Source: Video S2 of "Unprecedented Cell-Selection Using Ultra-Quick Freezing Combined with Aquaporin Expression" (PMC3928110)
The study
The authors ask whether the water channel aquaporin-4 (AQP4) affects how cultured mammalian cells withstand ultra-quick freezing and thawing, and whether this could be used to select cells carrying a co-transfected gene of interest.

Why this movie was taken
It is the no-freezing condition of a functional test of endothelin receptor A (ETAR); a companion movie shows cells after three freeze/thaw cycles. CHO cells were transiently transfected with an ETAR plasmid (ETAR-IRES-AQP4 in the main text; the video caption says ETAR-IRES-EGFP). They were loaded with the calcium indicator Oregon Green 488 BAPTA-1/AM (green, brighter when intracellular calcium rises). The methods say 10 µM endothelin-1 was added 60 seconds into imaging. Single panel, confocal, 60× water objective; 37 frames, about 10 s apart on average, printed clock from about 1 s to 6 min 1 s. Scale bar 20 µm; the caption's frame size of 320 × 320 µm does not seem to match the bar.

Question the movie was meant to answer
Does intracellular calcium change in these unfrozen transfected cells when endothelin-1 is added, and if so in which cells and when?

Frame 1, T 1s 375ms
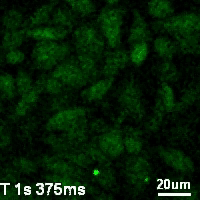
These CHO cells are at rest about a minute before endothelin-1 is due, and because they have not been frozen their calcium machinery is presumably intact. Pumps in the plasma membrane and ER normally hold cytosolic calcium near 100 nM while the ER stores far more. ETAR, if a cell has taken up and expressed the plasmid, should sit in the plasma membrane. In other cells, endothelin binding makes it activate Gq and phospholipase C, producing IP3 that opens ER calcium channels within seconds; calcium entry from outside can then prolong the rise. The experiment asks whether this chain works here. Because transfection is transient, probably only some cells carry enough receptor to respond.

Oregon Green BAPTA-1 gives a dim, diffuse signal through closely packed, spindle-shaped to rounded cells, as expected of an indicator that fluoresces somewhat even at resting calcium. A few cells are brighter, notably one compact oval cell, but a single-wavelength dye cannot separate higher calcium from heavier loading or greater thickness. If the caption's construct was used, EGFP would add to the signal, since its emission is nearly identical to this dye's (PMC3482699). The tiny intense spots are probably dye aggregates or debris rather than calcium release. Each cell's own baseline is therefore the reference, and nothing yet identifies the receptor-expressing cells.

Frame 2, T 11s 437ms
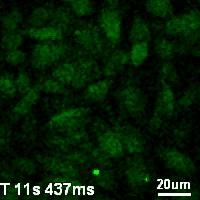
The CHO cells stay at resting calcium, as expected with endothelin-1 not due for about another 50 seconds. Oregon Green BAPTA-1 remains dim in almost every cell, and no cell brightens throughout its cytoplasm as it would if its ER stores had opened. Pumps and leaks are therefore probably in balance, with no obvious spontaneous transients between these two samples, although a brief one could fall inside the 10-second gap.

Several cells appear to change outline, and the broad, dome-shaped cell now looks more like a thin bright crescent. Changes of this kind are no larger than photon noise makes in so dim a signal, so they show neither crawling nor local calcium release. A real response will have to raise a whole cell well above this flicker, and the receptor-expressing cells remain unidentified.

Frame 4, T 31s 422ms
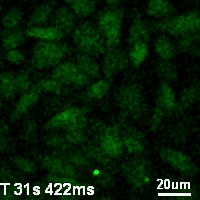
The CHO cells are still holding resting calcium, now for about 30 seconds of baseline with endothelin-1 not due for roughly another half minute. No cell brightens through its whole cytoplasm and stays bright, and none fades steadily. So the scanning light is not visibly triggering calcium release, and most cells are probably keeping their Oregon Green BAPTA-1 with little leakage or bleaching. The compact oval cell remains the brightest throughout. A steady excess like this fits heavier dye loading, thickness or possible EGFP better than a calcium transient, though a chronically higher resting calcium cannot be excluded.

The dome-shaped cell looks broader again and its neighbours differ slightly from sample to sample, but its total signal hardly changes. This is the flicker of a dim signal rather than crawling or local calcium release. The flat baseline does not show which cells carry ETAR, because an unoccupied receptor would be expected to signal little.

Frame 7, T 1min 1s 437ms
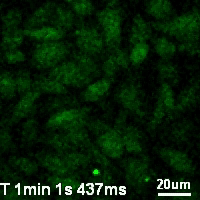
The CHO cells reach the planned moment of endothelin-1 addition with nearly all of them at resting calcium. One spindle-shaped cell, lying between the compact oval cell and the dome-shaped cell, is the exception: in the 1 min 1 s sample its Oregon Green BAPTA-1 signal is about 16% above its own baseline, over both ends of the cell. This could be a small, brief calcium rise, but one sample in so dim a signal is not enough to call it one, and it does not identify a receptor-expressing cell. No other cell brightens throughout its cytoplasm, and the compact oval cell simply keeps its usual excess.

The general silence does not yet argue against functional ETAR. The clock is only about a second past the nominal addition time, and the cells show no displacement that would mark the actual addition. Even if endothelin-1 is already in the dish, it must mix and diffuse to the cells, bind the receptor and drive enough IP3 production to open ER channels, which in other cells typically takes seconds or longer. The next few samples are therefore the first real test of which cells can respond.

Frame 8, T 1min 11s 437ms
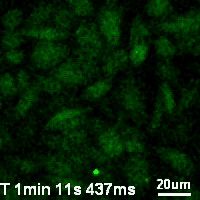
The CHO cells hold resting calcium about 11 seconds after the nominal endothelin-1 addition. The spindle-shaped cell that was slightly brighter 10 seconds ago is back at its baseline, so that small rise was either very brief or noise, and it did not start a sustained response. No other cell brightens through its whole cytoplasm. The compact oval cell keeps its usual excess, and a pinpoint within it is too small and too close to noise to count as local release.

The companion movie of frozen and thawed cells, imaged on the same schedule, shows what a response looks like: by its own 1 min 11 s sample about three quarters of the cells have risen together, most by half or more. Nothing like that happens here. Endothelin-1 at 10 µM should occupy ETAR quickly once it arrives, so either the peptide reached this dish later or the cells in view carry too little receptor. One sample cannot decide between these.

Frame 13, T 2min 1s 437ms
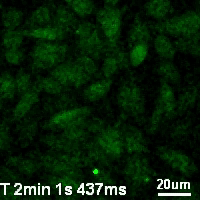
The CHO cells remain near resting calcium a full minute after the nominal endothelin-1 addition. Across samples about 10 seconds apart, no cell's Oregon Green BAPTA-1 signal climbs through the cytoplasm and stays high; individual cells average within about 7% of their own baseline. Responding cells in the companion movie stay clearly bright over the same minute, so a strong response is unlikely to have slipped between samples. Slow mixing alone now explains the silence less well. Either the peptide went in later than the methods state, or the cells in view carry too little working receptor. These frames cannot separate the two.

The compact oval cell is about 7% above its usual level in the latest sample, a difference it also reached earlier in this interval and lost again. That is within the flicker of a dim signal, although a very small rise cannot be excluded. Its earlier pinpoint did not persist, which supports reading it as noise.

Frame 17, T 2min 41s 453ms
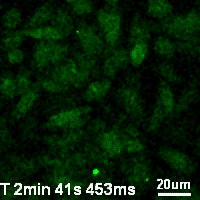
The CHO cells are still near resting calcium about 100 seconds after the nominal endothelin-1 addition. The compact oval cell's slightly brighter look fell back within 10 seconds and reappears in the latest sample at the same small size, without spreading to neighbours. It is fluctuating around a steady level rather than starting a sustained calcium rise. The dome-shaped cell looks fuller, with no lasting gain in Oregon Green BAPTA-1 signal.

In other cells, ETAR activation often gives a calcium spike followed by a lower plateau, fed by entry through plasma membrane channels after the ER has emptied. Most responding cells in the companion movie keep such a raised level for minutes. No cell here shows one, so a spike missed between samples followed by sustained entry is unlikely. Late addition or too little working receptor in these cells remain the likeliest explanations. The cells stay in place and keep their dye, so loss of membrane integrity is an unlikely cause of the silence.

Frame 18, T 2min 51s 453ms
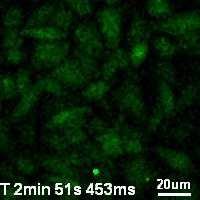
The CHO cells stay near resting calcium about 110 seconds after the nominal endothelin-1 addition, with no cell gaining Oregon Green BAPTA-1 signal throughout its cytoplasm. The dome-shaped cell looks brighter at one end than along the rest of its body. A calcium wave could start at one end of a cell, but it would raise the signal there and typically cross a cell this size within seconds, whereas the cell's total signal does not rise. Noise in a dim cell explains the uneven look better than local release, and the neighbours' small changes share no direction.

The compact oval cell is slightly brighter toward its centre, again within the range it has shown since baseline. This interval adds no evidence of ETAR signalling and still cannot distinguish late peptide delivery from too little working receptor.

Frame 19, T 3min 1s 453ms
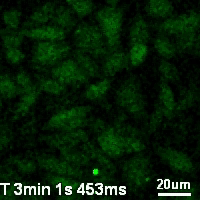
The CHO cells remain near resting calcium two minutes after the nominal endothelin-1 addition. The dome-shaped cell loses the bright end it showed 10 seconds ago, so that did not become a wave or a sustained rise, which fits noise. The broad cell near it keeps its signal, and the compact oval cell returns to its usual level, so neither is responding.

Oregon Green BAPTA-1 binds calcium with a dissociation constant near 170 nM (PMC4285738), so properly loaded dye should report modest rises above rest. In the companion movie the same dye, used in the same cell type, rises clearly in most cells. A response too weak for the dye is therefore a less likely reason for the silence than little or no store release, although no cell here has yet shown that its own dye load responds. Late peptide delivery and too little working receptor both remain possible.

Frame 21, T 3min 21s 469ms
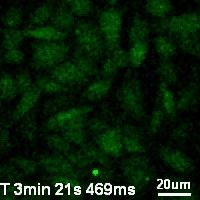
The CHO cells remain near resting calcium 140 seconds after the nominal endothelin-1 addition. The compact oval cell goes from its usual Oregon Green BAPTA-1 signal to slightly below it in the latest sample, which is no sign of a transient. A slender spindle-shaped cell at the far side of the gap from it is about 15% brighter in that sample, mostly along one part of its body, but a similar excess appeared before the peptide was due. The dome-shaped cell again looks like a crescent with a bright streak along one edge at unchanged total signal. None of these differences exceeds what noise gives in cells this dim.

CHO cells are commonly used as hosts for transfected receptors on the expectation that they respond little to the ligand without them. Most cells here could therefore stay silent even with the peptide present, and only transfected cells would be informative. No cell yet identifies itself as one of these, so late delivery and too little working receptor both remain possible.

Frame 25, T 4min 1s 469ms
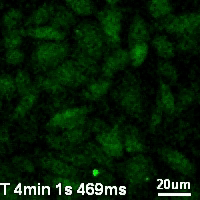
The CHO cells remain near resting calcium three minutes after the nominal endothelin-1 addition. The dome-shaped cell looks fuller at the end without a higher peak Oregon Green BAPTA-1 signal. The compact oval cell recovers from slightly below its usual level to its usual level, all within its earlier range. Repetitive calcium spikes, which Gq-coupled receptors drive in some other cells, would probably have caught at least one cell clearly bright in some sample, and none was.

No cell has yet shown a clear rise, so this movie by itself has not demonstrated that the loaded indicator can report one. Poor removal of its AM groups, or dye trapped in organelles, could mute a response. The strong rises in the companion movie make a general failure of the dye unlikely, but each dish was loaded separately. Late peptide delivery or too little working receptor remain at least as likely.

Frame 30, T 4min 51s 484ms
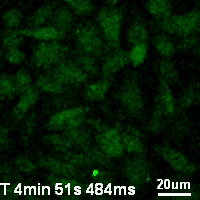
The CHO cells remain near resting calcium 230 seconds after the nominal endothelin-1 addition. The dome-shaped cell, its broad neighbour and the compact oval cell all hold a flat Oregon Green BAPTA-1 signal, with only the sample-to-sample flicker seen since baseline. The field as a whole has dimmed by a few percent, gradually and in every cell alike, which fits slow bleaching or dye loss rather than falling calcium.

In other cells the ETAR calcium spike usually peaks within about a minute, and the receptor desensitises rapidly through GRK2 (PMC4397213). If the peptide arrived on schedule, the main chance of a response has probably passed, so a first rise from now on would favour late delivery.

Nothing in this unfrozen condition has removed cells that lack the plasmid. If transfection was inefficient, this field may consist mostly of non-expressing cells, which would keep it quiet even with endothelin-1 present. That is a guess, since no marker here separates expressing cells from the rest.

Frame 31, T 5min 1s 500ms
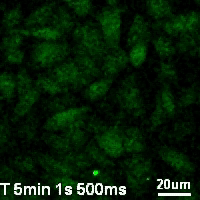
The CHO cells remain near resting calcium four minutes after the nominal endothelin-1 addition. The dome-shaped cell, the compact oval cell and the spindle-shaped cell between them all keep their usual Oregon Green BAPTA-1 signal. Small differences in their outlines have no shared trend and are no larger than noise.

Once IP3 opens the ER channels, calcium normally spreads through the whole cytosol within seconds, so a responding cell should brighten throughout. A sustained rise of about 20% would stand out in nearly every cell here, but a rise of 10%, or a brief one between samples, could still be lost. The late first rise that would favour delayed delivery has not appeared, but its absence does not rule delay out.

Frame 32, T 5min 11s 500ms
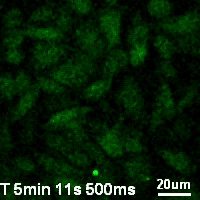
The CHO cells remain near resting calcium 250 seconds after the nominal endothelin-1 addition. The broad cell beyond the dome-shaped one and the compact oval cell keep their Oregon Green BAPTA-1 signal within the earlier range. The dome-shaped cell shows two pinpoints at its tip without brightening through its body; pinpoints this small could be noise or dye in vesicles, and do not show store release.

CHO cells have functional P2Y2 receptors for extracellular ATP (PMC10474472), a receptor type that usually works through the same Gq–IP3 route, and fluid shear can make cells release ATP onto them. A vigorous addition might therefore have stirred some calcium even in untransfected cells, but the quiet field is only weak evidence against one, since gentle pipetting may release too little. An ATP or ionophore control would show whether these cells and their dye can report a rise.

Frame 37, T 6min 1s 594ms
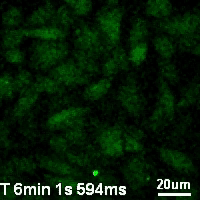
The CHO cells end the recording near resting calcium, five minutes after the nominal endothelin-1 addition. The dome-shaped cell, the compact oval cell and the broad cell keep their places and outlines, with only noise-like flicker. Their Oregon Green BAPTA-1 signal ends, in the field as a whole, about 5% below its starting level, a slow common loss that fits bleaching or dye leakage.

The movie's answer is therefore no clear calcium rise in any cell that outlasts one sample, before or after the planned addition; a weak or brief rise cannot be excluded. In the companion movie of frozen and thawed cells, on the same schedule, about three quarters of the cells brighten together between 1 min 1 s and 1 min 11 s. If the peptide reached this dish too and its dye works, none of about 40 cells responding means that responders are probably fewer than about 7% of this population. The simplest guess is that few unselected cells carry enough ETAR, whereas freezing left mainly cells that do. The two movies are separate dishes, and neither shows AQP4 or receptor level, so that link remains a guess.

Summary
The expected chain runs from endothelin-1 binding ETAR, through Gq and phospholipase C, to IP3, which opens ER calcium channels. Oregon Green BAPTA-1 would then brighten throughout the cytoplasm of a responding cell. From 1 s to about 1 min, the unfrozen CHO cells hold a dim, steady signal consistent with resting calcium. One spindle-shaped cell is about 16% brighter in the single sample at 1 min 1 s and is back at baseline 10 seconds later. After the nominal addition at 60 s, the resting state continues to 6 min 1 s. A compact oval cell stays brightest from the first frame. A dome-shaped cell seems to alternate between a filled outline and a crescent, but this is no more than noise in a dim signal, and its average outline does not change. The whole field dims by about 5%, which fits slow bleaching or dye loss. The cells keep their places and most of their dye, so gross membrane damage is unlikely. The pumps that maintain low calcium are therefore probably working, while the receptor pathway is not visibly engaged. Few receptor-expressing cells is my leading guess.

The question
No cell shows a clear, sustained calcium rise at any time, so no responder or response time can be named. The contrast with the companion movie of frozen and thawed cells is strong: there, about three quarters of the cells brighten between 1 min 1 s and 1 min 11 s, typically by around 75%, and most stay bright for minutes. A lasting rise of 20% would have been seen in nearly every cell here; a 10% rise, or a spike between samples, could be missed. If endothelin-1 arrived, none of about 40 cells responding means that responders are probably fewer than about 7% of the population. The companion shows that the dye, peptide and schedule can work, but in a different dish. In this one, endothelin-1 delivery is not visible, no marker identifies ETAR-expressing cells, and no control proves that the loaded dye can report a rise. The pair fits freezing having selected receptor-carrying cells, without proving it.

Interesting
1. The compact oval cell stays brighter than its neighbours throughout. It may be thicker, more heavily loaded, EGFP-positive or higher in resting calcium. The difference is clear; its cause is not. A ratiometric dye, with a spectrally separate expression marker, would distinguish these.

2. One spindle-shaped cell brightens by about 16% in a single sample at 1 min 1 s, over both ends, the only such outlier among about 40 cells. It could be a brief calcium transient or a rare noise event, and it is far smaller than the companion's responses. My confidence that it is biological is low. Imaging at one frame per second or faster, with repeated additions, would test it.

3. No cell visibly responds around the planned addition, although CHO cells have functional P2Y2 receptors (PMC10474472) that ATP released by fluid shear could activate. The addition may have been gentle, ATP release low, or the dye unresponsive. The lack of a strong response is secure; its meaning is not. Adding buffer alone, then ATP, then ionomycin with calcium, would separate mechanical stimulation, native Gq signalling and dye competence.

